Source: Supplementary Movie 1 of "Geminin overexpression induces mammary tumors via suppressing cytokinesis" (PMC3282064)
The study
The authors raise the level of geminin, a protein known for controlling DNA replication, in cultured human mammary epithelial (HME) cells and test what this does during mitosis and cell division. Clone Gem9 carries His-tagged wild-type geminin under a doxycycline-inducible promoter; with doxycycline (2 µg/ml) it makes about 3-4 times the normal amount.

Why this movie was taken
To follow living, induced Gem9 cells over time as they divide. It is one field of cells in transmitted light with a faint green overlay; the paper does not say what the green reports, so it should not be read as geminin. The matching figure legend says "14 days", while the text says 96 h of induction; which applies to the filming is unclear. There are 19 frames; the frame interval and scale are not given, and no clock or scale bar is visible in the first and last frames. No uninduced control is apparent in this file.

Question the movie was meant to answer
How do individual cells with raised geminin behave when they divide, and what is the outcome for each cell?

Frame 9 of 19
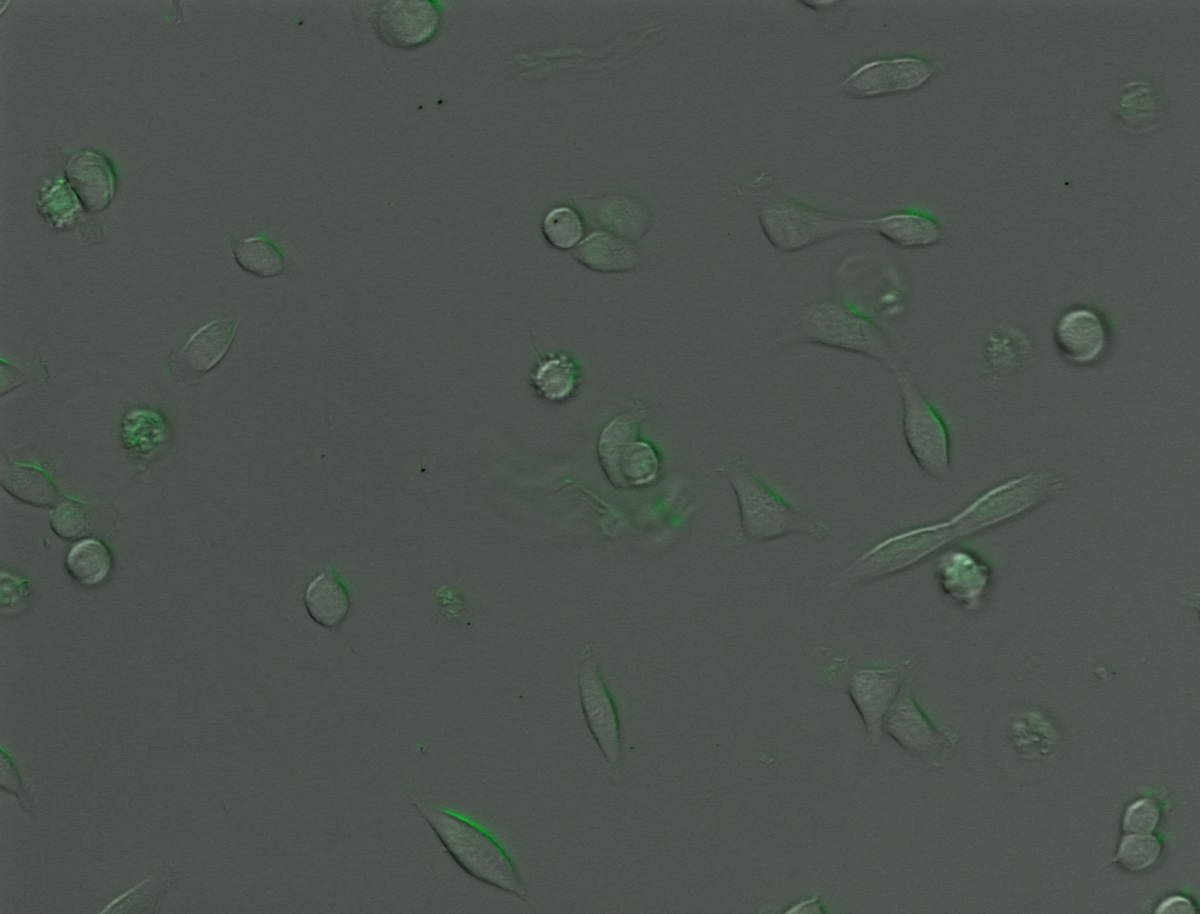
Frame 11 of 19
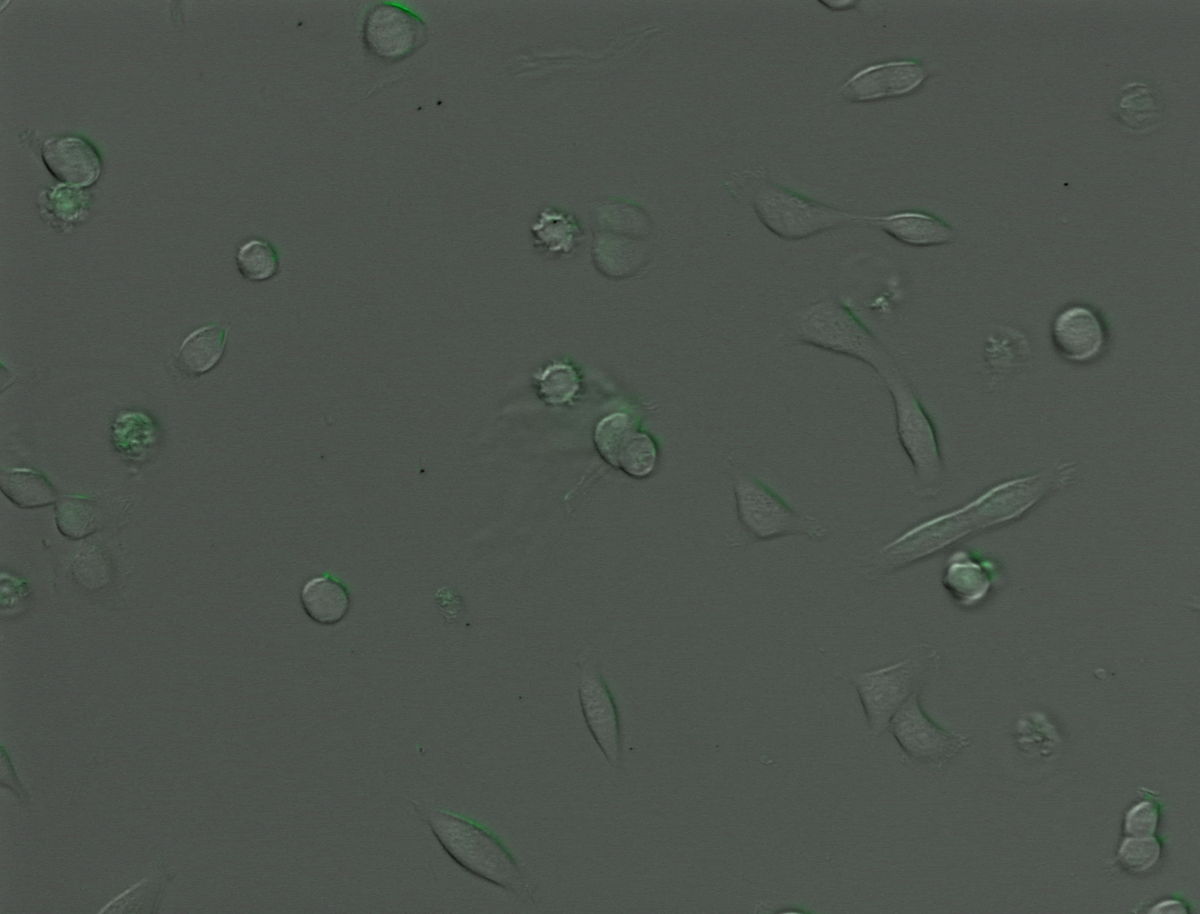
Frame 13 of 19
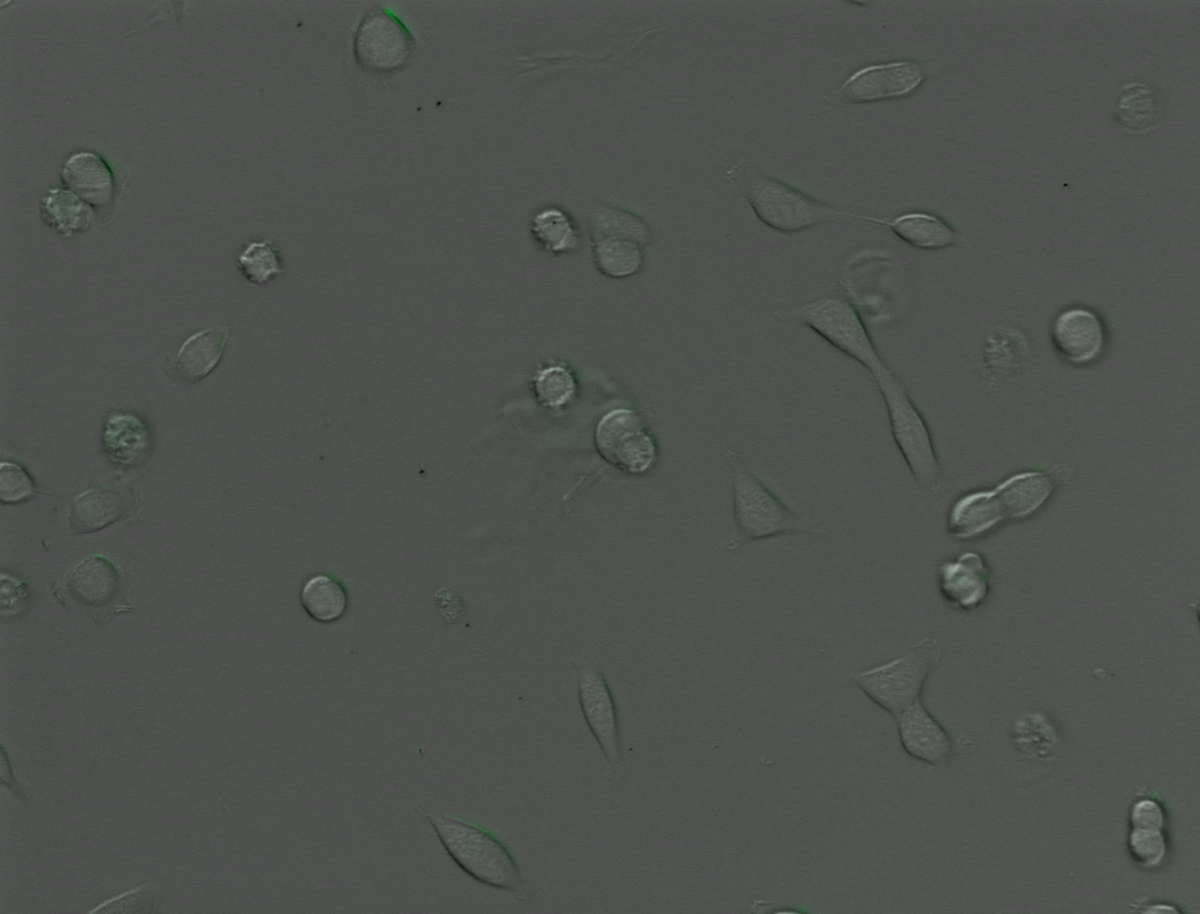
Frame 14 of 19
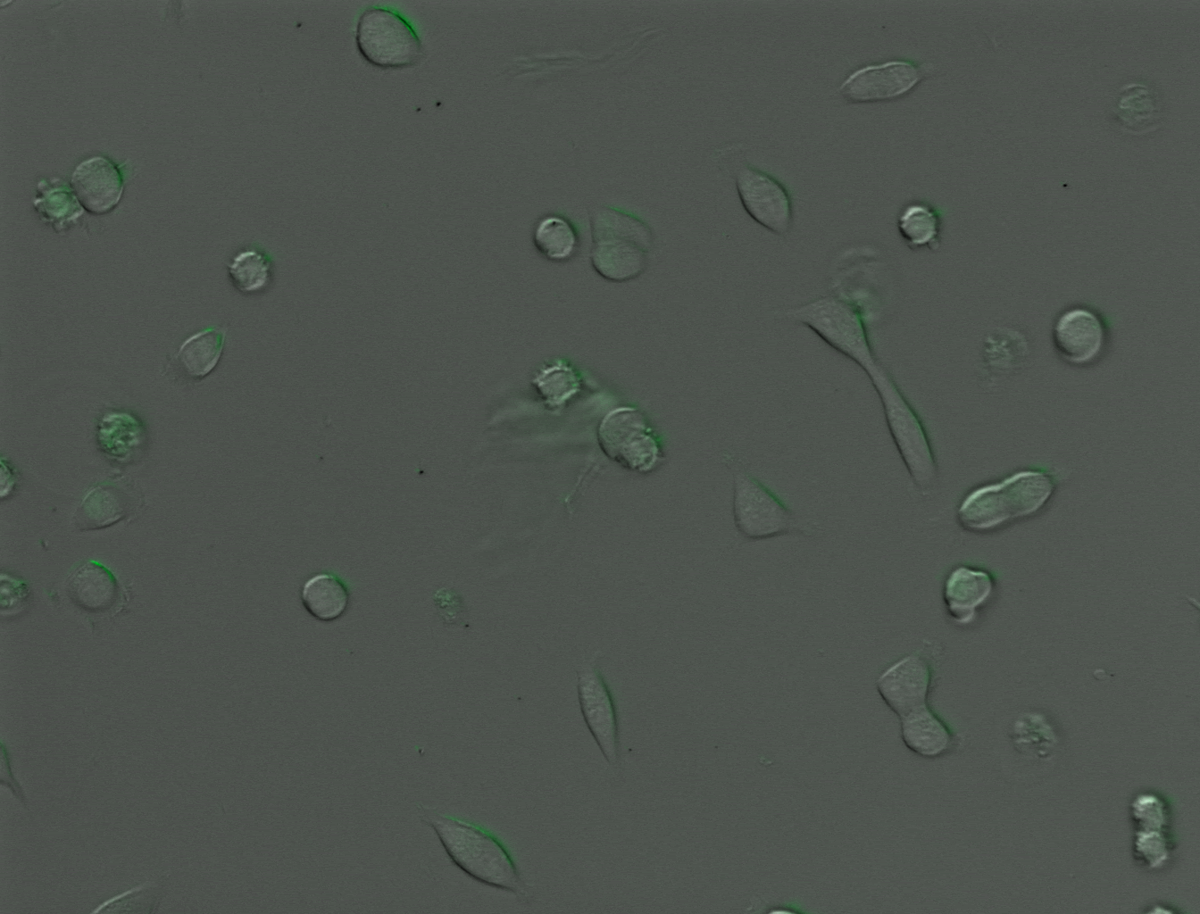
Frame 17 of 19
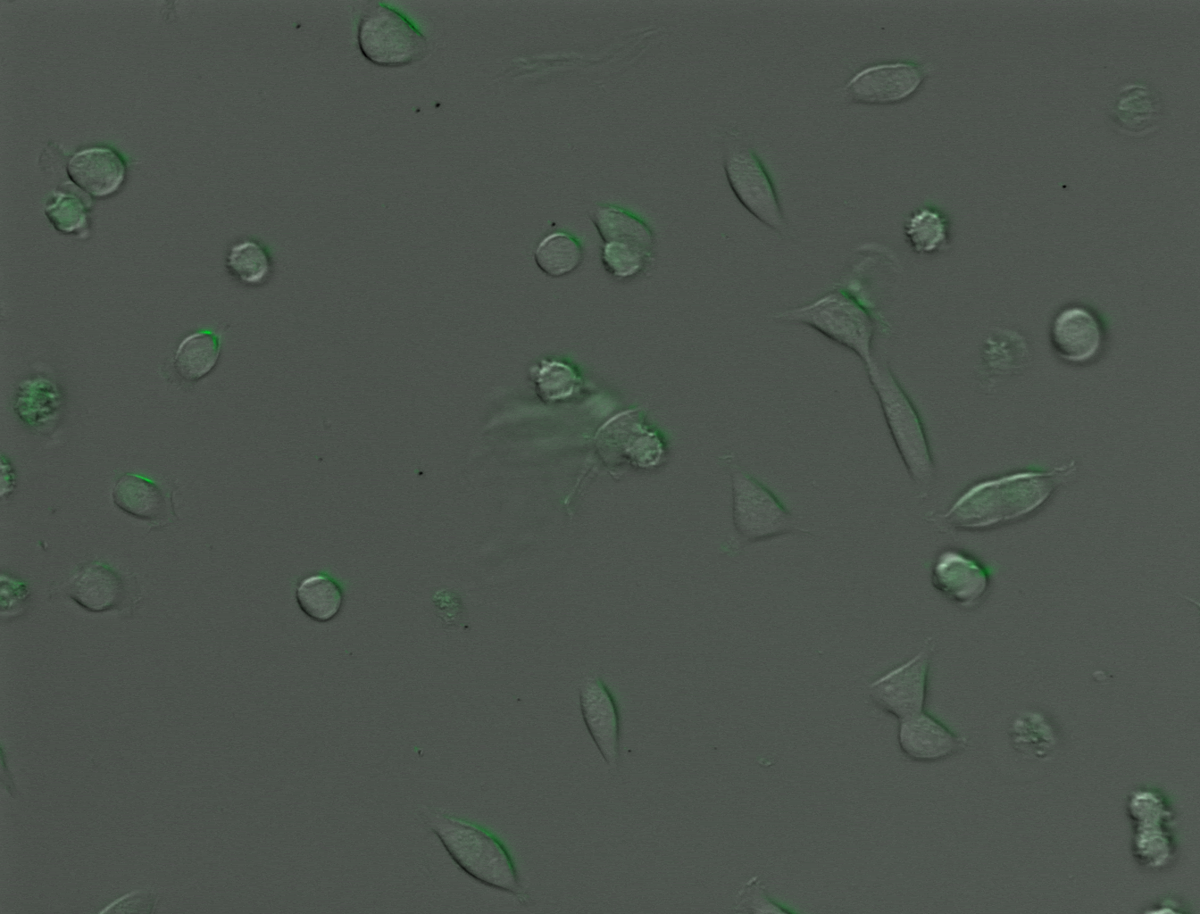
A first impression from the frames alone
A pair looks merged, splits into two lobes on sudden contraction, then looks merged again. The waist fills until the pair resembles one long spindle (frames 11 to 12). Within one frame the pair shortens strongly and a sharp waist returns (frame 13). By frame 17 the outline is one smooth spindle with a darker band across the middle. A simple one-way furrow regression does not predict the return of the waist. A residual cortical ring or a hidden cell boundary may persist in the spread state and show itself under contraction, so a smooth outline alone is a poor sign of completed fusion.

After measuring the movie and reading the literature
A failing division notch reappears when cells contract
In one pair of joined daughter cells the waist never narrowed again when the pair suddenly shortened in the movie, but a later still of the same pair in the paper's own figure shows a one-sided notch after the outline had become smooth.

No membrane, nuclear or ring marker and no uninduced movie is available, so cause and mechanism are untested. What follows concerns one pair of cells.

Cells that fail the last step of division are often scored by shape: the waist widens until one smooth outline remains. The first reader saw a pair that seemed to merge, become two-lobed on sudden shortening, then merge again.

The shape sequence is there. The pair is long in frames 11-12, short and two-lobed in 13, and a smooth spindle with a middle band by 17, without splice or focus jump. But the waist does not return. At frames 11-12 it was still visible, at 0.75-0.79 of lobe width, and at frame 13 it was 0.78; its width rose from 22.3 to 25.8 to 32.0 px (a check agrees). Re-narrowing was seen in 0 of 1 events. Length fell from 173 to 96 px in one frame, so the remaining dent was squeezed into a shorter span. Scaling frame 12 uniformly accounts for about 6.8 of the 7.9 px of notch depth seen at frame 13. The 1.1 px excess goes against a purely passive account. A one-way regression nevertheless predicts most of what is seen. The dark mid-band is clear in 13-18, weaker in 19, and not detectable when the pair was spread.

The source paper's Figure 4E holds the better evidence. It shows this pair as cell 1, labelled failed and tetraploid: two-lobed at 60', smooth spindle at 80' and 100', compact with a sharp dent on one edge and an oblique inner line at 120', spindle at 140'. The last three panels seem to lie after the movie ends (inferred). Here a notch did follow a smooth outline, in 1 of 3 cells labelled failing; I saw no such return in cells 2 and 3. Its one-sidedness speaks against a full ring. The text passages read do not mention it. By eye, movie pair 3 lost its notch once, and the lower-right pair kept a boundary until it blebbed.

That outline alone can mislead is in print: human fibroblasts keep a septin-lined ingressed membrane while looking binucleate. What is left is a single case. I hold mainly passive sharpening for the movie event at about 75%, and a persisting membrane or cortical remnant at 120' at about 60%, with a true binucleate cell at 25% and new furrowing at 15%. The modest caution is that 'tetraploid' for cell 1 rests, in this figure, on a shape that had not settled.

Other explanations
For the mid-zone at 120', exclusive options summing to 100%. (1) Sister cells still separated by membrane, 35%. For: mid-band in frames 13-19 and internal line at 120'. Against: a single smooth rim at frames 17-19 and at 80'-100'; band not detected in spread frames 9-12. (2) Leftover cortical or membrane fold in an otherwise joined cell, 25%. For: notch reappears with compaction. Against: no marker, one edge only. (3) True binucleate cell; the band is cytoplasm between two nuclei and the dent is shape or a bleb-like fold, 25%. For: band lies between two textured zones; pair 3 shows a similar band and notch that fade with rounding; dent on one edge only. Against: dent is discrete and aligned with the internal line. (4) Newly active furrowing, 15%. Against: no re-narrowing in the one event that could be measured; one-sided dent. Imaging artefact of the movie event: under 5%.

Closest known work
Nearest: PMC5823655 (opened): human fibroblasts with two close nuclei look regressed, but late ingressed membrane is retained with septin-7 and most later divide by traction; it says it is often not obvious whether two close nuclei are two cells, a bi-nucleated cell with ingressed membrane, or one with regressed membrane, and that time-lapse can settle it in sparse adherent cells. Same: outline can mislead. Left as new here: one spontaneous smooth-to-notched change in an adherent geminin-overexpressing pair. Others opened: PMC6702736, septin slows bridge regression in detached cells, some regress later; PMC3741384, bilobular blocked cells, most divide on re-attachment, some lose the constriction; lobes indistinguishable when pressed together; PMC4891019, daughters re-approach and fuse after chrysotile; PMC11090133, late furrow regression in human hepatocytes. PMC4910772 opened, matching passages uninformative, not used.

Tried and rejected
Threshold segmentation merged the pair with its blebbing neighbour; areas and axes not used. Column-step search for a septum was inconclusive: strongest steps often lay away from the middle. A +-35 px notch chord was replaced by fixed and length-scaled chords. Green channel not used: identity unknown. Figure 4E is not in the sandbox, so its notch could not be measured. Pair 3 and the lower-right pair were judged by eye, not measured. Ten literature searches found no report of repeated contraction-revealed lobes; weak evidence. Changed on re-checking: overlapping rival percentages made exclusive; persistent-structure estimate lowered from 65% to 60%, novel case from 0.30 to 0.25, interest from 0.30 to 0.25; 'purely passive' softened to 'mainly passive'.

